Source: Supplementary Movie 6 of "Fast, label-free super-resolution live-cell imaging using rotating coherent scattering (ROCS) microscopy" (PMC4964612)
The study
The authors light unlabelled living cells with a blue laser (488 nm) that circles through all directions during each exposure, and collect only scattered light from close to the coverslip (total internal reflection, dark field). Contrast comes from local refractive index changes, with no stain. They test the method on mouse macrophages and helical bacteria.

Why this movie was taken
It goes with an image series of a living J774 mouse macrophage recorded at 44 Hz (23 ms per frame). The frames appear to be difference images between recorded frames: red-hot colours mean strong change, black means no change. In the matching figure, the bright spot to the right of the cell is a 350 nm glass bead. Single panel, 40 frames. That each frame is a difference of directly consecutive images is inferred from the figure; the printed marks at upper right are not reliably readable, and no scale bar is visible.

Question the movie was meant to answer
Where, and how much, does the scattered-light image change over short times, in the cell and around the bead?

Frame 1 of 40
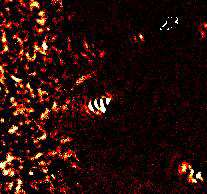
A J774 macrophage is pressed against the coverslip, and the experiment probes how restless its underside is over tens of milliseconds. The evanescent light reaches only the lowest part of the cell: the ventral membrane, the actin cortex beneath it, adhesions, and any vesicles or organelles lying close by. In macrophages generally, actin assembly and myosin remodel this layer to support crawling, ruffling and particle capture, while motors move vesicles and thermal forces jostle everything. If each frame compares consecutive 23 ms exposures, a still structure vanishes, however strongly it scatters.

At this moment the cell is active throughout its visible base. Change is broken into small patches and short, curved or elongated streaks separated by quiet gaps, so many structures are shifting locally, with no sign of the cell moving as one body. Activity thins toward the margin, where one slender streak may be a filopodium or ruffle edge flickering. Actin growth covers only nanometres in 23 ms, so membrane undulation and vesicle jitter probably contribute more.

Just beyond the margin, a strongly changing striped object is probably the glass bead; its stripes fit a small displacement of its interference pattern. Whether the cell holds it is not yet clear. The surrounding medium is nearly silent, apart from a few isolated scatterers.

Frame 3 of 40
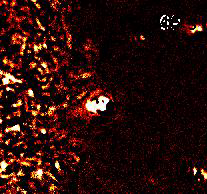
The macrophage's underside keeps fluctuating without the cell advancing: its active zone and margin stay put while the hot spots within it reshuffle almost completely. Few strong patches last from one difference image to the next, so bursts of local movement seem briefer than the sampling interval. That suits undulating membrane and jostled vesicles better than sustained actin-driven protrusion, though slower remodelling could lie beneath. The slender marginal streak fades into diffuse activity, then returns in the same place, which suggests an anchored filopodium or ruffle edge wobbling rather than growing.

The bead swings from stripes to a weak crescent to a nearly solid patch, yet stays at one site. In water, a free 350 nm sphere typically wanders a few hundred nanometres in 23 ms, so this one is probably confined, by the cell or by the glass. Stripes fit sideways jitter; the solid patch could be a change in height within the evanescent field. The halo on its cell-facing side may be the bead's own scattered light, so it isn't evidence of a cell response.

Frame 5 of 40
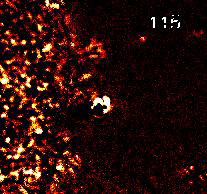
The macrophage keeps its base in rapid local motion, still with no net advance. An elongated burst deep in the active zone flares and is gone one image later, leaving smaller, rounder hot spots, probably jostled vesicles or membrane dimples. The now readable clock mark, 115, fits five 23 ms steps and supports the assumed interval.

Along the margin on one side of the bead, a faint patch grows into a broader, ring-like cluster, perhaps a thin ruffle or lamella flexing toward or away from the glass. One such flare cannot be called protrusion. Between it and the bead, a short streak fades and returns in place, as expected for an anchored fold.

The bead shrinks to a narrow diagonal change, then becomes a horseshoe at nearly the same site, so it still looks confined. Its cell-facing halo has vanished and that neighbouring strip is nearly silent, which favours stray bead scatter or brief membrane jitter over sustained engulfment.

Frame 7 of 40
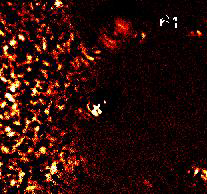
The macrophage's base stays restless but does not advance. The ring-like cluster at its margin contracts to a patch and then becomes short curved streaks close by, which fits a flexing ruffle better than protrusion. A slender curved line appears deeper in the cell, perhaps a membrane fold or vesicles in a row, but one image cannot decide.

Beyond the cell, a faint, fringed pair of patches shifts closer to that margin, leaving unusually deep darkness where it had been. This is probably an unfocused particle drifting in the medium; such a step in 23 ms suits diffusion, and a loose cell process is less likely.

That dark wake, and the clock digits that vanish when unchanged, suggest consecutive subtraction showing only brightening. The quiet strip I noted beside the bead may therefore have been dimming, so it was weak evidence against engulfment.

The bead's bright arc flips to its opposite side, then shrinks toward the cell: back-and-forth jitter at one site, consistent with tethering or confinement but not capture.

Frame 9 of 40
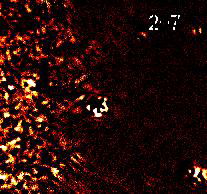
The macrophage's base keeps fluctuating in place. Deep in the cell, an elongated burst gives way to a brighter, hooked cluster slightly further from the margin, leaving a dark strip near the burst's former site. A fold or vesicle may have shifted inward, or a neighbour may have brightened as it dimmed. The apparent step is a sizeable fraction of the bead's image; motors typically carry cargo only tens of nanometres in 23 ms, so thermal or membrane motion is likelier. The ruffle-like streaks at the margin disappear, again without protrusion.

The drifting particle vanishes, leaving darkness and no new patch nearby. It probably diffused out of the illuminated layer, which makes a cell process still less likely and supports brightening-only subtraction.

The bead brightens into a nearly solid patch, then shows a broken rim around a dark centre, as if it briefly approached the glass and rose again. Its cell-facing halo returns and weakens with it, favouring stray scatter over a cell response. It remains confined but not visibly engulfed.

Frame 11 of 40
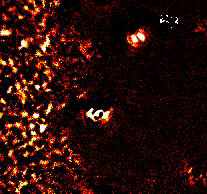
The bead makes its clearest directional move so far, sliding along the macrophage's margin rather than into the cell. Its broken rim becomes a crescent on the edge away from the short marginal streak, then a flatter patch slightly further along, with darkness behind both times. Two steps the same way could be tether slack, rolling on the glass or chance Brownian motion; they don't show cell pulling. The streak returns near its old place, so it probably isn't rigidly joined to the bead. Faint glow follows the bead, again suggesting stray scatter.

The macrophage's base still reshuffles in place: the deep hooked cluster breaks into separate spots and is then lost, arguing against steady cargo transport or a growing fold.

Out in the medium, a diffuse patch sharpens into a bright, two-lobed one, probably a particle descending into the evanescent layer. It may be the earlier one returning, so its disappearance may have been only a brief vertical excursion.

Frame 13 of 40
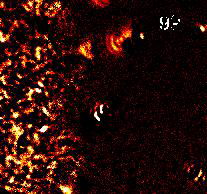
The bead's motion now looks more like confined wandering than directed handling by the macrophage. It shifts away from the cell, appearing as a large, nearly solid patch with darkness on its cell-facing side, then narrows to two stripes on the side nearer the cell. That reversal weakens the idea of a sustained slide in my last note. A loose tether or sticking to the glass would both fit; engulfment isn't visible.

The particle in the medium stays near its site for one image, then spreads into a fringed arc nearer the cell, leaving darkness behind. It is probably diffusing toward the margin while rising out of focus, much as before.

Facing it, the old ruffle site flares again without advancing. The ruffle may be flexing there, though scatter from the particle could contribute, so contact can't be inferred. The short marginal streak is absent. Deeper in the cell, hot spots keep reshuffling, consistent with jostled vesicles and membrane rather than coordinated flow.

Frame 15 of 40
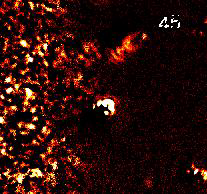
The macrophage's margin flexes without gaining ground. The short streak between the bead and the old ruffle site returns for one image, longer and sharper, then gives way to diffuse patches spread along the margin. In the undifferenced series of this cell, the streak lies on a stout process that has stayed bright to within a few per cent, with its tip in place. An anchored filopodium or fold swaying slightly therefore fits better than one leaving the evanescent layer, and no growth is needed. Deeper in the cell, round hot spots recur in one neighbourhood, probably jostled vesicles, but none can be followed confidently as moving cargo.

The fringed object outside now forms an elongated chain that shifts toward the cell, then back out, keeping a similar orientation. A small spot beyond its outer end recurs at nearly one place. I was too confident in a freely diffusing particle: a slender cell process wavering above the glass is again plausible, though no link to the margin is visible.

The bead brightens into a large patch with a strong cell-facing halo, then leaves an outward arc with darkness on its cell-facing side. It probably neared the glass, then shifted outward, still confined and without visible engulfment.

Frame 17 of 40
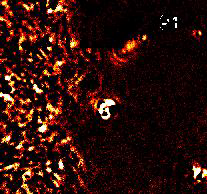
The elongated object outside the macrophage now behaves as if held at its far end. Its inner part swings sideways, away from the bead, then back within two steps, each time leaving darkness behind, while the small spot at its outer tip stays put. A process rooted in the cell should move least near the cell, so my revived idea of one looks weaker. A particle or fragment stuck to the glass at one end and swung by thermal motion fits better, though a filopodium attached at its tip can't be excluded.

The macrophage's edge flickers along slender lines, first on the object's side of the bead, then as a pair of beaded streaks on the other. In the undifferenced series, that second stretch of margin holds a standing fan of slender processes, so the streaks are probably their edges swaying rather than new ruffles; the margin does not advance. Deeper in, a curved burst appears and vanishes in the usual reshuffling.

The bead shifts outward again, then returns as a looped patch with its cell-facing halo: still confined, with no visible engulfment.

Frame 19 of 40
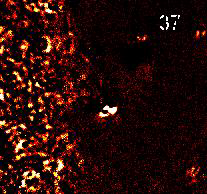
The elongated object outside the macrophage now slips out of the illuminated layer. It first broadens and shifts outward toward the bead's side, then gives way to deep darkness with only a faint haze further from the cell. The small spot at its outer tip still flickers in place without it. My idea of an object anchored there therefore weakens: the spot is probably a separate stuck scatterer, and the object a rising, defocusing particle, though a tethered fragment tilting upward could look similar.

The bead's image breaks into an incomplete ring, then a two-lobed patch slightly further along the margin, away from the short streak. Its weak halo now lies on that leading side rather than the cell's, favouring stray scatter over a cell response.

At the old ruffle site, a striped patch lasts one image. The membrane may have dipped, but nearby particle scatter is possible. The beaded marginal streaks break up while the short streak returns in place: flexing, without advance.

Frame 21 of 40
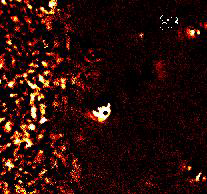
The macrophage briefly concentrates its basal activity in the region facing the bead. Three compact, rounded hot spots flare together, then give way to elongated bursts slightly deeper in the cell, roughly in a line parallel to the margin. Vesicles jostled side by side or a membrane fold dipping toward the glass would fit. Because the spots flare as the bead brightens, a response to the bead is tempting, but a single coincidence amid constant reshuffling is weak evidence.

The bead spreads toward the cell with a strong halo, then becomes a loop around a dark centre as the halo shrinks. It probably neared the glass or the cell and recoiled, still confined and without visible engulfment.

The object in the medium faintly reappears, then steps away from the cell, leaving darkness behind and supporting a drifting, defocused particle. The old ruffle site still flickers with curved streaks as that particle recedes. This brightening-only view hides a slower change there: in the undifferenced series the site has dimmed by about a fifth since roughly 0.4 s. It was as bright before the particle arrived, so lost glare does not explain this; a ruffle lifting from the glass probably does. The margin does not advance.

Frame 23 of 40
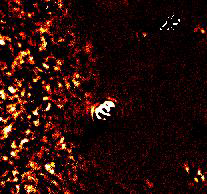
The bead makes a strong swing and reverses while the macrophage stays in place. It spreads into a nearly solid, elongated patch along the margin, with a broad glow reaching obliquely to the cell's edge, then becomes stripes shifted back the other way. The glow's former path turns dark and the halo reappears on the side that had just been dark. A membrane tether could have entered the evanescent layer briefly, but the diffuse shape and prompt reversal favour the bead's own scatter. It remains confined, with no visible engulfment.

Where the glow meets the margin, a bright spot and nearby beaded streaks flare, then largely fade. Folds probably flexed there, perhaps helped by stray light. Deeper in, the line of bursts becomes a cluster, then scattered spots, arguing against a lasting fold. That region does not intensify with the bead's larger flare, further weakening the idea of a response.

The drifting particle is gone, probably out of the illuminated layer.

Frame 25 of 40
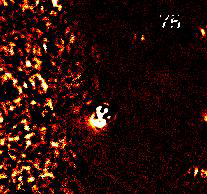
The macrophage begins a small but lasting change at its margin. On the old ruffle side of the bead, two roughly parallel streaks appear, then break into faint fringed speckle. In the undifferenced series they mark the stout process there, which now broadens on the side away from the bead by about a third of its earlier, steady width and does not narrow again at once. A second fold or process settling beside the first would fit, as would a thin sheet spreading from it. Its tip does not advance.

Deeper in, a branched chain of activity is followed by a hooked burst beside the same place, differently oriented. A flexing membrane fold or wobbling tubular organelle would fit, but unrelated neighbours flaring in turn could look alike.

The bead dims to a thin, broken crescent, darkening the neighbouring strip of cell, then brightens into a two-lobed patch shifted along the margin, away from the ruffle site, as the cell-facing glow returns. It probably rose and fell within the evanescent layer while staying confined. Because its glare reaches the margin, local membrane movement there may be masked, and early engulfment cannot be fully excluded.

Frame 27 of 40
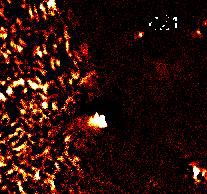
The macrophage's base brightens over a wide area, without advancing and probably without moving more. The undifferenced series shows the cell about 2% brighter in the latest step, while brightening and dimming together are no larger than usual; a view showing only brightening makes this look like extra activity. Some isolated scatterers outside brighten in the same step, so a slight focus or illumination change may contribute, and this is not yet a coordinated cell response.

The deep hooked burst fades to a small arc, then a chain of strong bursts appears in the same neighbourhood, modestly favouring a persistent fold or tubular organelle that wobbles, though separate vesicles could share the site. A long, slender streak also appears along the margin on the old ruffle side. It follows a straight, filopodium-like process that stands there throughout the undifferenced series so far, so it probably swayed or brightened slightly. The stout process nearer the bead keeps its new breadth.

The bead swings outward and toward the ruffle side as a hooked arc, then reverses to a compact patch, with darkness trading sides each time. Its cell-facing glow follows, reinforcing stray scatter and confined jitter over engulfment. A faint round haze in the medium may be the drifting particle re-entering the illuminated layer.

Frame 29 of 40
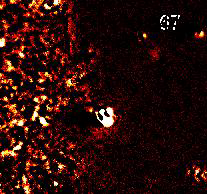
The macrophage's widespread brightening ends within two images, and the margin has not advanced. In the undifferenced series the whole cell dims slightly as the strongest isolated scatterer outside dims too, while the total amount of change stays level. A slight focus or illumination change therefore remains a better explanation than a coordinated cell response. The deep chain splits into separate spots, while small rings appear nearer the margin for one image. A large vesicle such as a macropinosome, or a membrane dimple, could produce a ring, but so could interference. Since the chain does not return, the persistent wobbling fold or tubule I favoured looks less likely. The slender marginal streak shortens, then reappears fainter and slightly further out, as a swaying process might.

The bead jitters toward the cell, then outward, leaving a dark cell-facing strip as its halo swings sideways. This remains confined motion without visible engulfment. In the medium, the haze drifts away from the bead's side and condenses, probably a particle sinking toward the glass. The changing clock digits fit 644 and 667 ms, strengthening the case for consecutive, brightening-only subtraction.

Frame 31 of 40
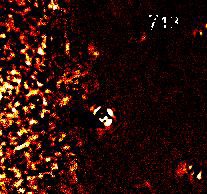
The macrophage's base looks brighter again deep inside, but this mostly reflects a net brightening of the cell by about 2% in the latest step; in the undifferenced series the amount of change is near its usual level. A pair of bursts persists for two images, changing from separate to nearly joined, then breaks into scattered spots. Neighbouring vesicles or a membrane fold brought briefly toward the glass would fit; cargo transport does not.

Near the margin, a slanted group of streaks fades and returns at almost the same place. It covers the stout process that broadened earlier and is still about half again as wide as at the start, so a lasting rearrangement with flexing on top fits better than a fold that merely comes and goes. The slender streak also returns, shorter, along the straight process on the old ruffle side. The margin does not advance.

The bead's bright pattern moves toward the cell with its glow, then becomes a broken ring as the cell-facing strip darkens again. That reversal reinforces confined jitter and stray scatter, without visible engulfment.

The particle in the medium leaves darkness at its old site, so it probably moved or rose. A faint flicker nearby could be that particle or the stuck scatterer already there.

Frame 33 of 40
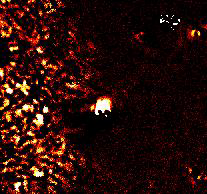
The macrophage holds its margin while its basal activity reshuffles into a few large, rounded bursts deep in the region facing the bead. A strong cluster on the old ruffle side flares for one image and is lost. Vesicles or membrane dimples approaching the glass together would fit. Such bursts once before flared as the bead brightened, but an intervening larger bead flare lacked them, so a cell response remains weakly supported.

The slanted streaks near the margin weaken, then flare slightly closer to the bead's level. In the undifferenced series the broadened process stays put and keeps its extra width through both images, so this is probably its two edges and a neighbouring fold brightening by turns, not loss of the structure.

The bead reaches toward the cell as stripes, then swings along the margin toward the ruffle side as a nearly solid patch. The glow's former path darkens, again fitting stray scatter and confined motion without visible engulfment.

The faint flicker in the medium recurs at nearly one place, favouring a stuck scatterer over the drifting particle.

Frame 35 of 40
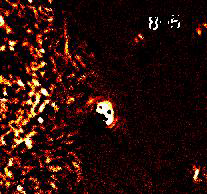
The macrophage's deep basal region links up into an extended, branched band of activity facing the bead, while its margin holds. The rounded bursts first break into scattered spots and one narrow streak, then elongated bursts spread across a wider area one step later. The cell brightens slightly overall in that step, which exaggerates the spread in this view. Even counting brightening and dimming together, however, the region facing the bead has changed about a third to a half more in these last few steps than early in the movie, partly because it also scatters more. Membrane folds flexing toward the glass or crowded organelles jostling together would fit; a response to the bead is possible but unproven.

The slender marginal streak returns faintly, then sharpens at the same place with a tapered outline, along the straight, filopodium-like process that has stood there throughout.

The bead drops back away from the ruffle side, then swings outward and partly returns, darkness switching from its ruffle side to its cell-facing side. Its curved glow follows: confined jitter and stray scatter, without visible engulfment. The clock fits 805 ms after 782, with the 0 hidden inside the former 8, supporting brightening-only subtraction.

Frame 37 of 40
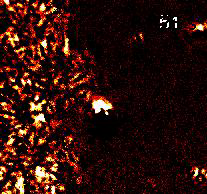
The macrophage's basal activity loses its linked pattern within one step: the branched band breaks into scattered spots, then compact clusters flare facing the bead and farther along the cell, away from the ruffle side. Such rapid turnover suits jostled vesicles and membrane briefly approaching the glass, and gives no sign of one coordinated movement.

The margin flexes without advancing. Its slender streak breaks up, then returns shorter and thicker in the same place, as an anchored filopodium swaying would. A pair of spots flares near the old ruffle site for one image, followed by slanted, roughly parallel streaks between there and the bead. These follow the two edges of the broadened process, which in the undifferenced series is still brightening and widening slowly inward. One structure remodelling fits better than separate folds taking turns.

The bead swings away from the ruffle side, then back toward it, with darkness and glow trading sides: confined, reversing jitter, still without visible engulfment. Outside, the stuck scatterer dims and recovers in place, while one far from the cell brightens strongly, so they don't change in unison.

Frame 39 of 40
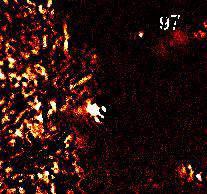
The macrophage reaches the end of nearly one second with its base still reshuffling and its margin essentially unmoved. The deep clusters break into scattered bursts, then several small loops appear toward the ruffle side, with a speckled cluster facing the bead. Grouped vesicles or membrane dimples could make such loops, but so could interference, and one image cannot decide.

The slender marginal streak is lost, then returns longer and tapered in the same place. The filopodium-like process beneath it never disappears in the undifferenced series; its brightness changes by only about a tenth, so slight swaying fits better than dipping in and out of the evanescent layer. The slanted streaks brighten as a pair, then leave one straight line nearer the bead. In that last step the process brightens along its bead-facing edge while the inner part dims, so the widened structure is probably rocking.

The bead shifts away from the ruffle side, then toward the cell, where its glow spreads over the margin. This remains confined jitter; neither sustained pulling nor engulfment is visible, though slower or glare-masked handling can't be excluded. Faint haze in the medium is probably a particle re-entering the illuminated layer.

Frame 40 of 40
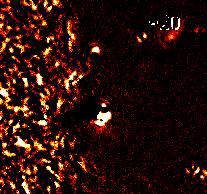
The macrophage ends the recording still restless at its base, with its margin unmoved. The deep loops and speckled cluster give way to compact bursts and a short chain. This doesn't rule out macropinosomes, because a vesicle that stopped moving would also vanish here, but it shows no stable ring. Near the margin, the slanted line becomes a forked group as the inner part of the broadened process brightens and its bead-facing edge dims, reversing the last step. That process is now about 1.7 times its starting width, with its tip in place: a lasting rearrangement, not protrusion. The slender streak returns broken and slightly further out, probably its process swaying. A compact spot flares at the old ruffle site, too brief to call protrusion.

The bead reverses outward and away from the ruffle side, and the strip of cell its glow had covered darkens, again favouring stray scatter. In the medium, the haze condenses into a brighter patch, as a particle sinking toward the glass would.

Over about 0.9 s, change is strongest at the confined bead and widespread but short-lived beneath the cell. Jostled organelles, undulating membrane and the fluctuating cortex probably explain most of the cell's signal; neither advance nor engulfment is visible.

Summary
The evanescent light samples only the macrophage's ventral membrane, cortex and nearby organelles. The undifferenced series of the same cell (Supplementary Movie 7) confirms that each image shows only what brightened between consecutive 23 ms exposures. From the first image to about 920 ms the cell's base never quietened: its bursts rearranged almost completely between images, yet the underlying pattern persisted, so structures mainly fluctuated about lasting places while drifting slowly. Thermal jostling of vesicles, membrane undulation and a fluctuating actin cortex would all fit. The amount of change in the cell stayed level within about 8%; the apparent surges near 620 and 710 ms were mostly cell-wide brightenings of about 2%. The margin did not advance, but it changed in two lasting ways that are hard to see here. The ruffle site dimmed by roughly a quarter to a third between about 0.4 and 0.6 s. From about 0.5 s, a stout process between it and the bead widened about 1.7-fold on its inner side. The bead jittered and reversed repeatedly, confined by either a tether or the glass. Neither engulfment nor sustained pulling was visible. Defocused particles in the medium came and went.

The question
Change is strongest at the bead throughout, as stripes, arcs, rings or solid patches (frames 1, 11, 21, 31, 40). Beneath the cell it is widespread, patchy and short-lived, stronger in the interior than near the margin. The open medium is nearly silent apart from isolated scatterers and drifting particles, and a long filopodium lying on the glass is nearly silent too. This movie alone only ranks the changes, because dimming is hidden and the display saturates after a modest brightening. Measured in the undifferenced series, the average change per 23 ms step is about 37% of local brightness at the bead, 13% in the cell interior, 8% at the margin and 5% along the long filopodium; some of this is noise. Bead glare reaches the margin (frames 22, 39). A strong scatterer gives a large difference for a small movement, so these values do not measure distance moved.

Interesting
1. Two marginal streaks recur, each on a standing process: a short one beside the bead (frames 1, 3, 14) and a slender one on the ruffle side (frames 27, 35, 37, 39). The flicker is therefore slight swaying, not appearance and loss; I am confident of this. The short process then widens (frames 24 to 40), perhaps a second fold settling beside it or a sheet spreading. The widening is clear, its cause is not. Labelled actin and membrane would separate these; actin inhibition would show whether it needs assembly.

2. Interior activity exceeds marginal activity even where the two are equally bright, so stronger scattering or camera noise alone cannot explain it. A stiffer, better-attached edge or a more mobile interior cortex and organelles could. In related recordings most adherent J774 filopodia were static while the cortex was dynamic, with actin reorganisation thought the likeliest cause (PMC8975811). A fixed J774 cell in a companion movie shows no growing rearrangement over 1 s, whereas a living one does. Fixation also stops much passive motion, so active and thermal causes remain open. In T cells, ATP-dependent work dominated vibrations mainly below 3 Hz (PMC8222795), which hints at a largely thermal fast part. ATP depletion with vesicle and actin labels would test it.

3. The interior region facing the bead changes more late than early, by about a quarter relative to its own brightness, while most of the cell does not. Local signalling, a passing organelle or chance could explain it. My confidence is low: the region was picked after the fact, and its activity does not follow bead brightening frame by frame. Repeats with and without a bead beside the cell would test it. The bead's own shift along the margin is not a sustained drift, because over the following 8 s it wanders back and forth within a limited zone.

